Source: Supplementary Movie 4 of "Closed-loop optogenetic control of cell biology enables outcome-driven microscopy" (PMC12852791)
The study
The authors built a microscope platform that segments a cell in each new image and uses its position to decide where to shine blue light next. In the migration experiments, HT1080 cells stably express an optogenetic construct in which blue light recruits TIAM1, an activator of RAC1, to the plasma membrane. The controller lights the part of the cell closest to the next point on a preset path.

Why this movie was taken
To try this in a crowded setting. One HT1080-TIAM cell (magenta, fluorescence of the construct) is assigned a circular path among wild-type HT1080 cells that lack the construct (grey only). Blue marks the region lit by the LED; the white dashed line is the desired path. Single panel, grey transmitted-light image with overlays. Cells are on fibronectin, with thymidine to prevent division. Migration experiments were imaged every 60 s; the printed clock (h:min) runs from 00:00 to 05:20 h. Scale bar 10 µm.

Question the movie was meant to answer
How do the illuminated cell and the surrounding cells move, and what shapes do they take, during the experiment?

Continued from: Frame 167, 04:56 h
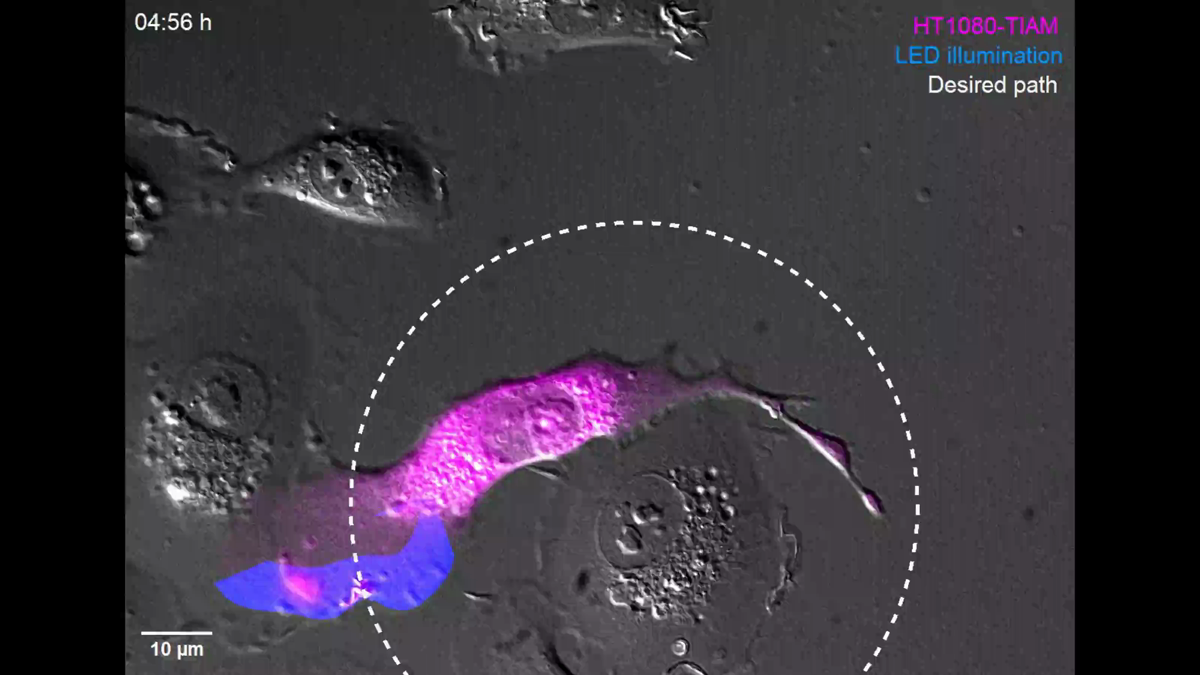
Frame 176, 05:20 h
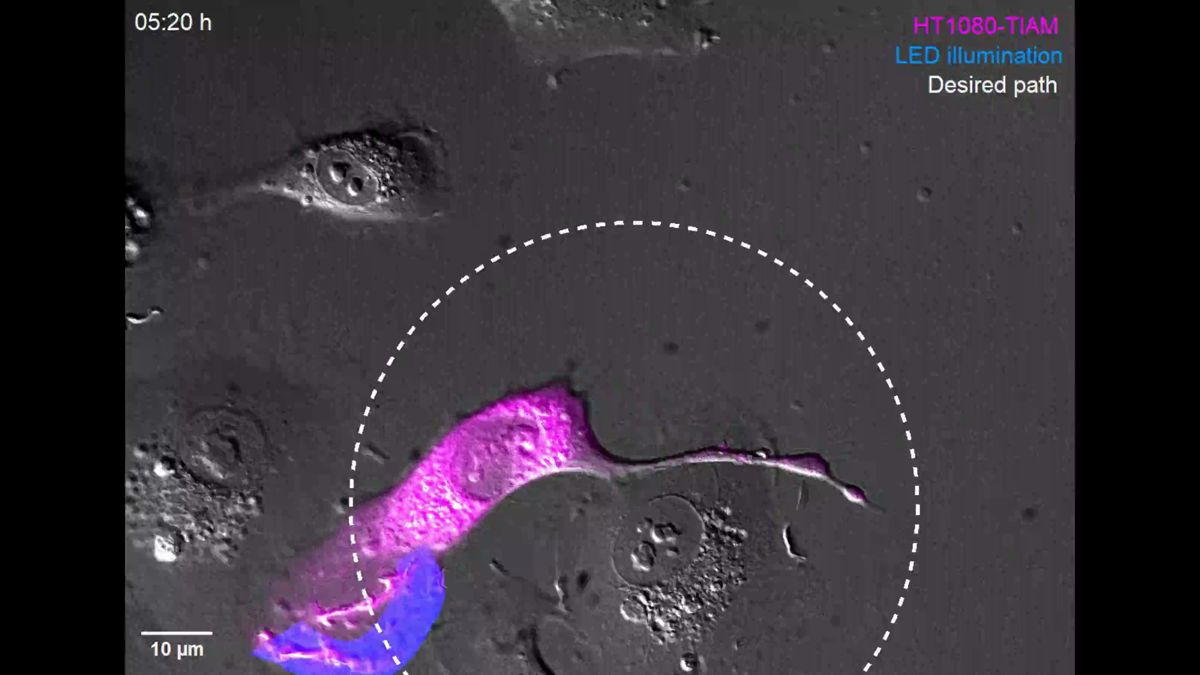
The HT1080-TIAM cell finally draws in its broad rear while its lit front pushes on along the path. The trailing edge of its body collapses abruptly after 05:12, leaving a blunt rear on a long thread, probably as lateral adhesions release under myosin contraction. The tail straightens and its tip slips about 3 µm, but has not let go. The nucleus advances roughly 7 µm.

At the front, construct-rich folds repeatedly form and shift, consistent with RAC1-driven actin, and the margin advances at least 8 µm before leaving the field. The unlit outer flank of the lamella withdraws about 10 µm, which fits steering, but the front's outer corner still lies about 18 µm outside the circle, so the outward spread is only partly corrected.

The departing overlapped cell moves about 7 µm along the route and the TIAM lamella pulls clear of its granules. The inner wild-type cell's nucleus shifts only about 3 µm, and a strand reaching toward the TIAM tail is lost. Across the movie, neighbours were overlapped or passed without blocking this cell, which fits light-guided steering, though no unlit TIAM cell is shown for comparison.

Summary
The HT1080-TIAM cell crawls by extending an actin-rich lamella, gripping fibronectin and drawing its body forward by contraction. Light-recruited TIAM1 should activate RAC1 locally, so moving the light should move the dominant front. Over 05:20 h its front rounded roughly the upper half of the circle. The front first ran ahead of the body (to 00:44), then turned as lit margins advanced and unlit ones withdrew (01:00–01:16). Two competing protrusions stalled the inner tip at 01:32, then merged by 02:00. Front and body then mostly advanced together until about 03:44. The front stalled from about 03:48 to 04:44, then resumed, and the body's broad rear collapsed after 05:12 while the tail tip stayed attached. Three wild-type cells shared the route. The elongated neighbour crawled past in the opposite direction to the TIAM tail, stayed tethered to the TIAM body until about 03:12 and then receded to the edge of the field. The thinly spread cell crawled ahead under the overlapping signal, then left the route from about 03:44. The inner cell crawled along the inside of the path, slowed from about 02:24, and withdrew toward the circle's centre around 03:56.

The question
The movie answers the descriptive question clearly. The front follows a curved route with deviations, while the body cuts inside it: the nucleus lies about 6 µm inside the path at 02:00 and 20 µm inside at 04:36. The cell changes from a fan covering about 1,200 µm² (01:20–02:20) to a narrow, long-tailed body of about 700 µm² (04:20), then spreads again. Wild-type cells crawl, ruffle, repolarise and change direction without a shared course. The TIAM cell overlaps neighbours (01:32, 03:28) and is not blocked. Whether light causes the steering is answered only partly. Turning with the light and withdrawal of margins after it leaves support this, but there is no unlit TIAM cell, no RAC1 readout and only one guided cell. The movie also cannot separate neighbours being pushed from neighbours crawling away.

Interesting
Rear release lags far behind steering. The tail tip slips only about 20 µm between 01:32 and 05:20, leaving a long thread. In the paper's movie of an isolated guided cell (Supplementary Movie 1), the cell stays compact and laps a circle at about 1.3 µm/min, against about 0.6 µm/min for the front here up to 03:44. The difference is clear, but its cause is not: crowding, adhesion to neighbours, light dose or cell-to-cell variation could each contribute. Imaging paxillin and myosin, or activating RhoA locally at the tail, with and without neighbours, would test them.

Ruffling and advance separate. The front advanced with few folds around 02:20 and 03:00 and stalled with many between 04:08 and 04:28; across the movie, folded area does not rise with net gain of the edge. I am fairly confident of this, although signal also rises with membrane thickness and the overlay hides part of the front. In PC-3 cells, light-driven RAC1 produced extension and ruffling as separable activities, and only extension depended on PI3K (PMC4029798). PI3K or adhesion may decide whether protrusion becomes movement here. A membrane reference, RAC1 biosensor, PI3K inhibitor and adhesion marker would help.

Contact did not stop the lit front, which spread across a wild-type cell's nuclear region (03:36). Sustained RAC1 activity may override contact inhibition, but HT1080 cells may simply not repel each other: in another study, colliding HT1080 cells kept moving toward their partner (PMC6589087). Confidence in a light-specific effect is low. Comparing many collisions with lit, unlit and TIAM1-catalytic-mutant cells, with confocal sections to show which cell lies above, would distinguish these.

